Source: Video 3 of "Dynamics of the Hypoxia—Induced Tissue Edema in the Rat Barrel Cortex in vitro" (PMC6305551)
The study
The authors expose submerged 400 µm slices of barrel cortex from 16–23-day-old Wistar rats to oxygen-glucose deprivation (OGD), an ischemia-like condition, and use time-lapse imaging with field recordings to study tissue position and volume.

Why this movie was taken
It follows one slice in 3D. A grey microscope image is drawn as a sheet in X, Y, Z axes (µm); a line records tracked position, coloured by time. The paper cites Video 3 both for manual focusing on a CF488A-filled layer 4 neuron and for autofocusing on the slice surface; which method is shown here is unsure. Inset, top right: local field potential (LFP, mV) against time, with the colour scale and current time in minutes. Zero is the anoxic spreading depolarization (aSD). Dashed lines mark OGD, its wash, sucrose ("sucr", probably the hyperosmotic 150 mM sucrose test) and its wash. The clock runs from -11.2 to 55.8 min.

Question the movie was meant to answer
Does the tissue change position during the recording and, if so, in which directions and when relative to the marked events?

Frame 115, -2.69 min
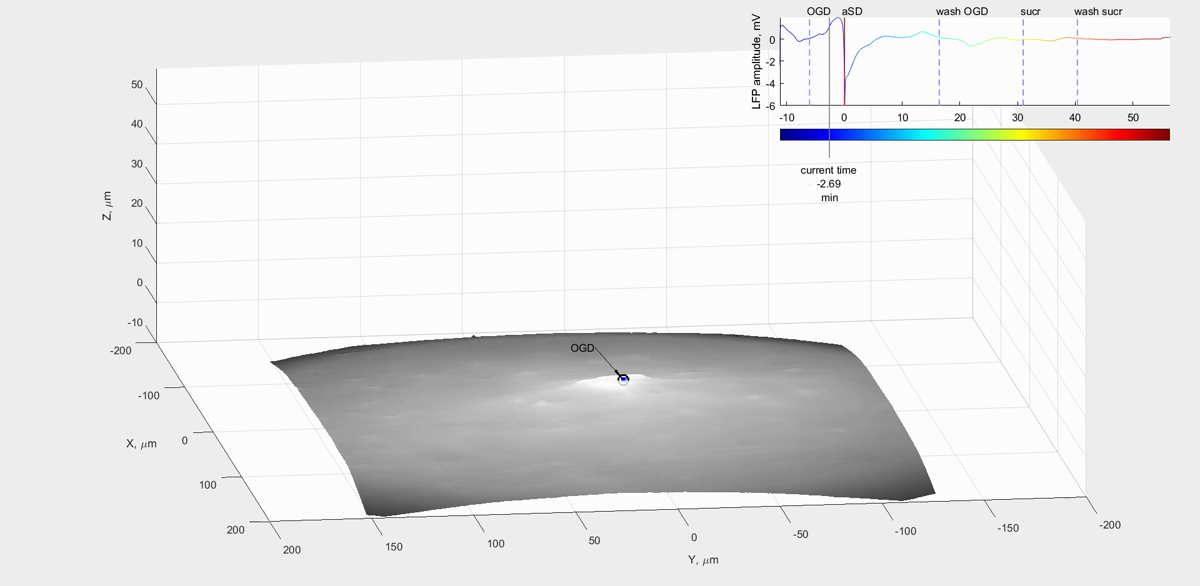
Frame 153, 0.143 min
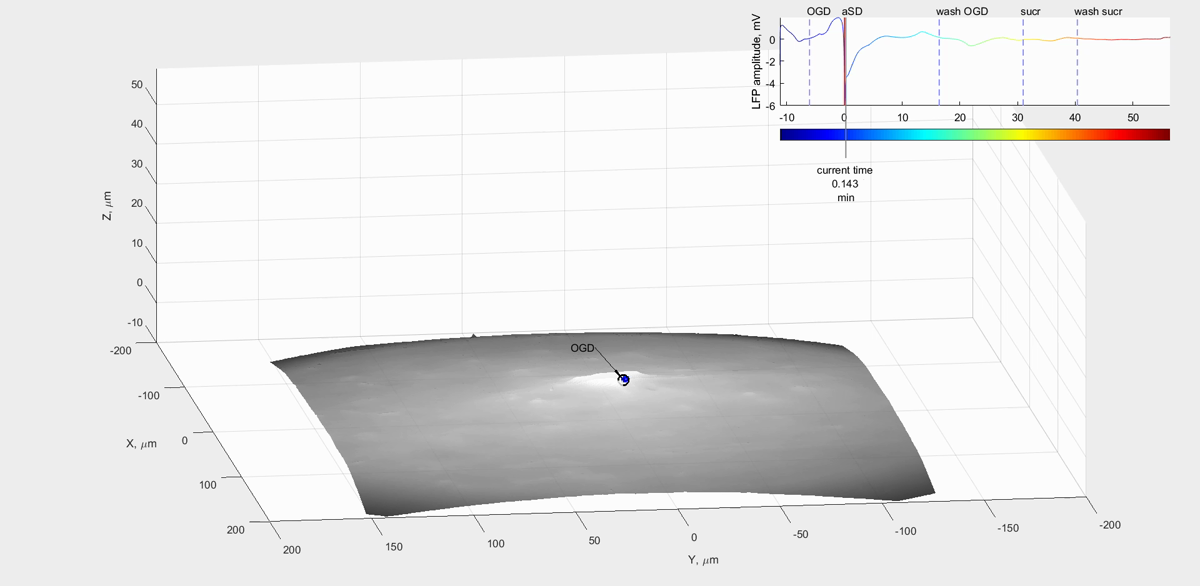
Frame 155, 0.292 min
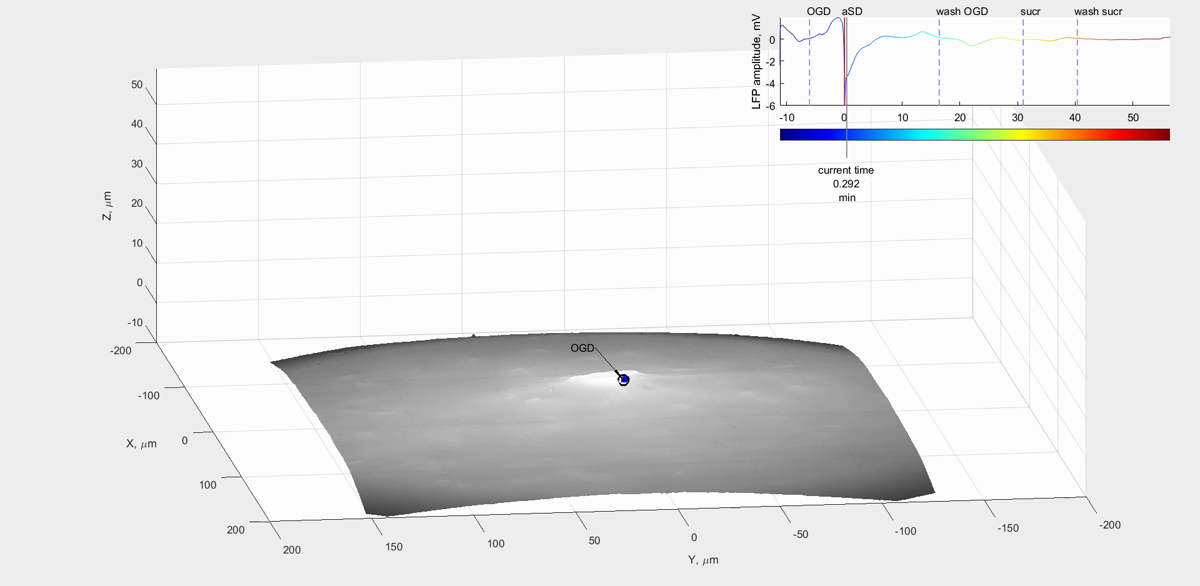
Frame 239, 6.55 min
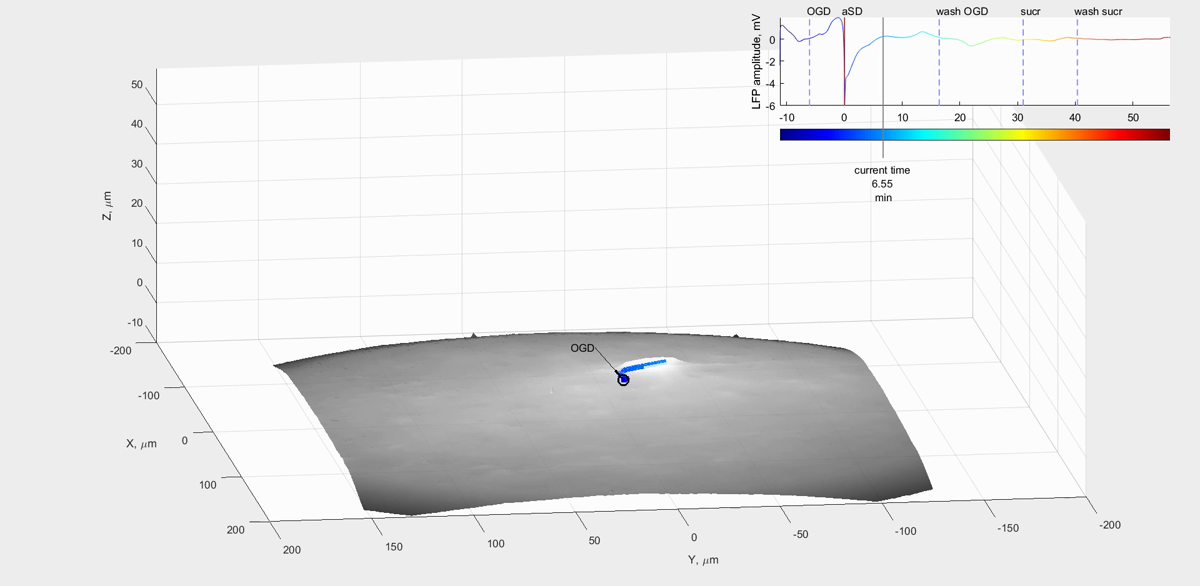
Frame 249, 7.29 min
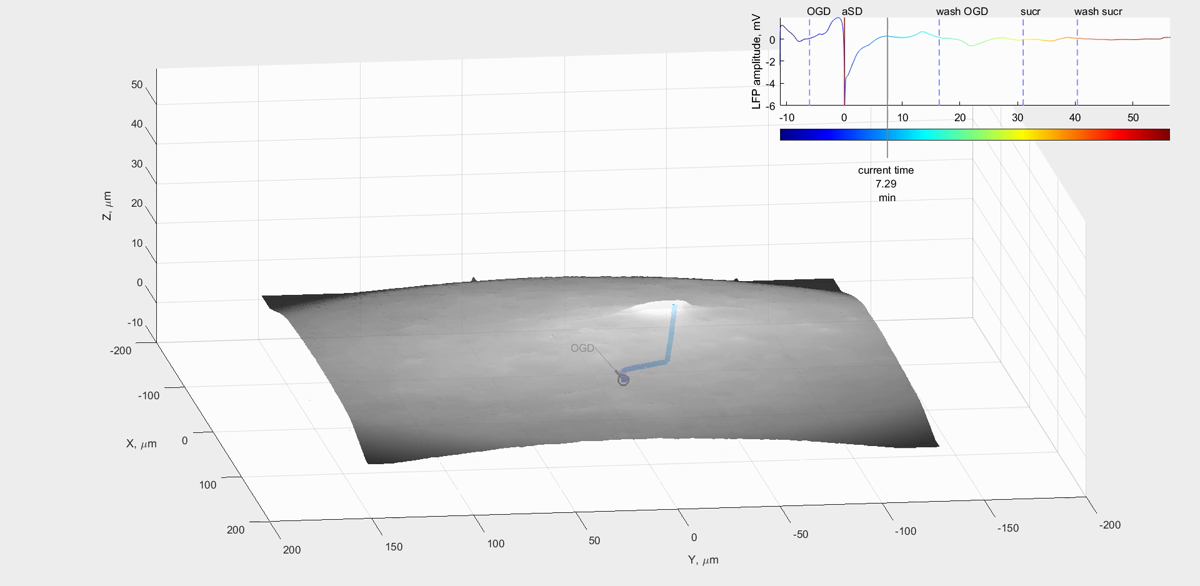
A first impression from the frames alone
Displacement starts along X with a fast burst at the electrical collapse; the Y slide joins about a minute later. Seen: after a baseline within 1-3 µm, the texture moves about 7 µm toward negative X in roughly 40 s around time zero (near 12 µm/min). It then continues at 4-5 µm/min, and Y motion starts only after a little over a minute. Inference: there may be two mechanical phases. The first could be a push or pull as the depolarization front crosses and neighbouring tissue swells unevenly, with little net volume gain. The second could be slower expansion as bath water enters. If so, the first direction may report where the wave came from, and motion might even lead the local LFP drop. Release of a stuck slice is an alternative.

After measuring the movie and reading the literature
Oxygen-starved brain slice lurches as its neurons depolarize
In one of three filmed rat cortex slices, the imaged tissue lurched about 9 µm sideways within roughly a minute of the electrical collapse caused by lack of oxygen and glucose, then drifted more slowly in a changing direction; the other two slices moved about 3 µm or less at that moment.

Neurons in an oxygen- and glucose-deprived slice collapse electrically in a travelling wave, the anoxic spreading depolarization, and the slice then swells. The first reader saw tissue move quickly along X at the collapse, with Y joining later, and suggested that the first push might report where the wave came from.

The limits come first. The burst is present in 1 of 3 slices, and the other two speak against it as a general event: about 1.7 µm at most in Video 1 and 1-3 µm in Video 2, both near jitter. The tests the idea needs, a wave map in this slice and many slices, cannot be run. Motion leading voltage cannot be resolved.

In this slice the fast X start is seen. Six of six texture patches move 8.6-9.4 µm toward negative X between -0.6 and +0.56 min, at 11-12 µm/min around time zero, then slow to 4-6 and 3.4-4.7 µm/min. Five consecutive 9-second steps of 1.2-2.3 µm stand against a baseline maximum of 0.35 µm. Direct matching agrees and recovers an injected shift. The sheet's front edge is fixed, and patches that brighten or darken move alike.

The Y claim holds only in part. The sustained negative-Y slide is later, but texture also steps about 3 µm in positive Y with the burst. The authors' own line does not confirm that step: it later lies 2.1-3.6 µm more negative in Y and 2-7 µm further in -X than the texture, and it is hidden at the burst itself. It supports early -X motion followed by a -Y slide, no more.

The patches share one vector to SD 0.3-0.4 µm, so the driver is probably outside the field (inference). The slice was held only at two distant borders. Bulk deformation or slip of the slice as the wave invades surrounding tissue, followed by edema drift, is the best account of this slice, at about 65%. An optical effect (13%), a wave-directed impulse (12%), a rendering artefact (5%) and a chance bump (5%) remain.

The paper says drift starts with or shortly after the depolarization, and Fig 3B plots this slice leaving along negative X, then bending toward negative Y. All six figures were viewed; Fig 2 shows hardly any border shift 20 s after the depolarization. Group onsets are later, 1.8 to 3.5 min. What is left as new is the speed and timing of the first 9 µm in one slice: a detail of a known effect.

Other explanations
The probabilities below, with 65% for the best account, sum to 100%.

1. Direction set by the incoming depolarization front, a mechanical impulse of the wave (the first reader's view): 12%. For: synchrony with aSD; far left reaches half-displacement about 0.1 min after front right. Against: that lag is below one kept frame; no wave map in this slice; in Video 2, where a front enters visibly from the right and another starts at the left edge, motion is only 1-3 µm with no clear vector along it. Needed test: first vector against wave direction in many slices; cannot be run.

2. Optical or focus effect (tissue rising or tilting through a fixed focal plane, changed refraction as transparency jumps): 13%. For: focus was manual and unchanged until about 7 min (Fig 3C); the line and texture disagree by 2-7 µm. Against: the shift persists and grows, and the published trajectory leaves along -X too.

3. Rendering artefact (brightness-driven sheet height): 5%. Against: fixed front edge, opposite brightness changes with the same motion, horizontal shift of about -6 to -10 px.

4. Stage or operator bump coinciding by chance: 5%. Against: a continuous run of five large 9-s steps at aSD and no baseline step above 0.35 µm. No fixed pipette is visible to exclude it.

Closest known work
Nearest: PMC6305551, the source (opened in full). Same slice and event: aSD-linked horizontal and vertical drift, with the X-then-Y path plotted in Fig 3B. What is left as new is only the measured speed and timing of the first 9 µm in one slice.

PMC7643106 (opened at passages): same group; edema displacement starts shortly after aSD, border onset group medians about 2.3-6.7 min, and patched cells are lost during or after aSD. In the passages returned, no fast burst or direction.

PMC5736969 (opened at passages): the AD front in the same preparation, layer 4 first, 4 mm/min vertically, variable patterns. In the passages returned, no tissue motion.

PMC8536653 (opened at passages): neurons start to swell within seconds of SD; supports fast local volume change, not bulk translation.

PMC4790933 and PMC9045477 (abstracts only): models of cell swelling in SD.

Seven searches turned up no paper tying first displacement to wave direction.

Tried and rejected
- Rendering or camera jump: rejected, front edge fixed to 0.01 px.
- Brightness-to-height artefact: rejected as main cause.
- Tracker bias: two methods agree and an injected shift is recovered.
- Authors' line as confirmation of the burst and +Y step: tested and not obtained; the line is hidden at the burst and later sits 2.1-3.6 µm more negative in Y. My earlier reading of close agreement is withdrawn.
- Motion leading the LFP: not resolvable.
- Wave-like lag across the field: about 0.1 min, below sampling, not claimed.
- Repeat in Videos 1-2: against, 0 of 2. The small backward motions there are near noise; the supposedly fixed pipette patch in Video 1 gave a spurious 1-2 µm step at aSD, so shifts of that size are not trusted.

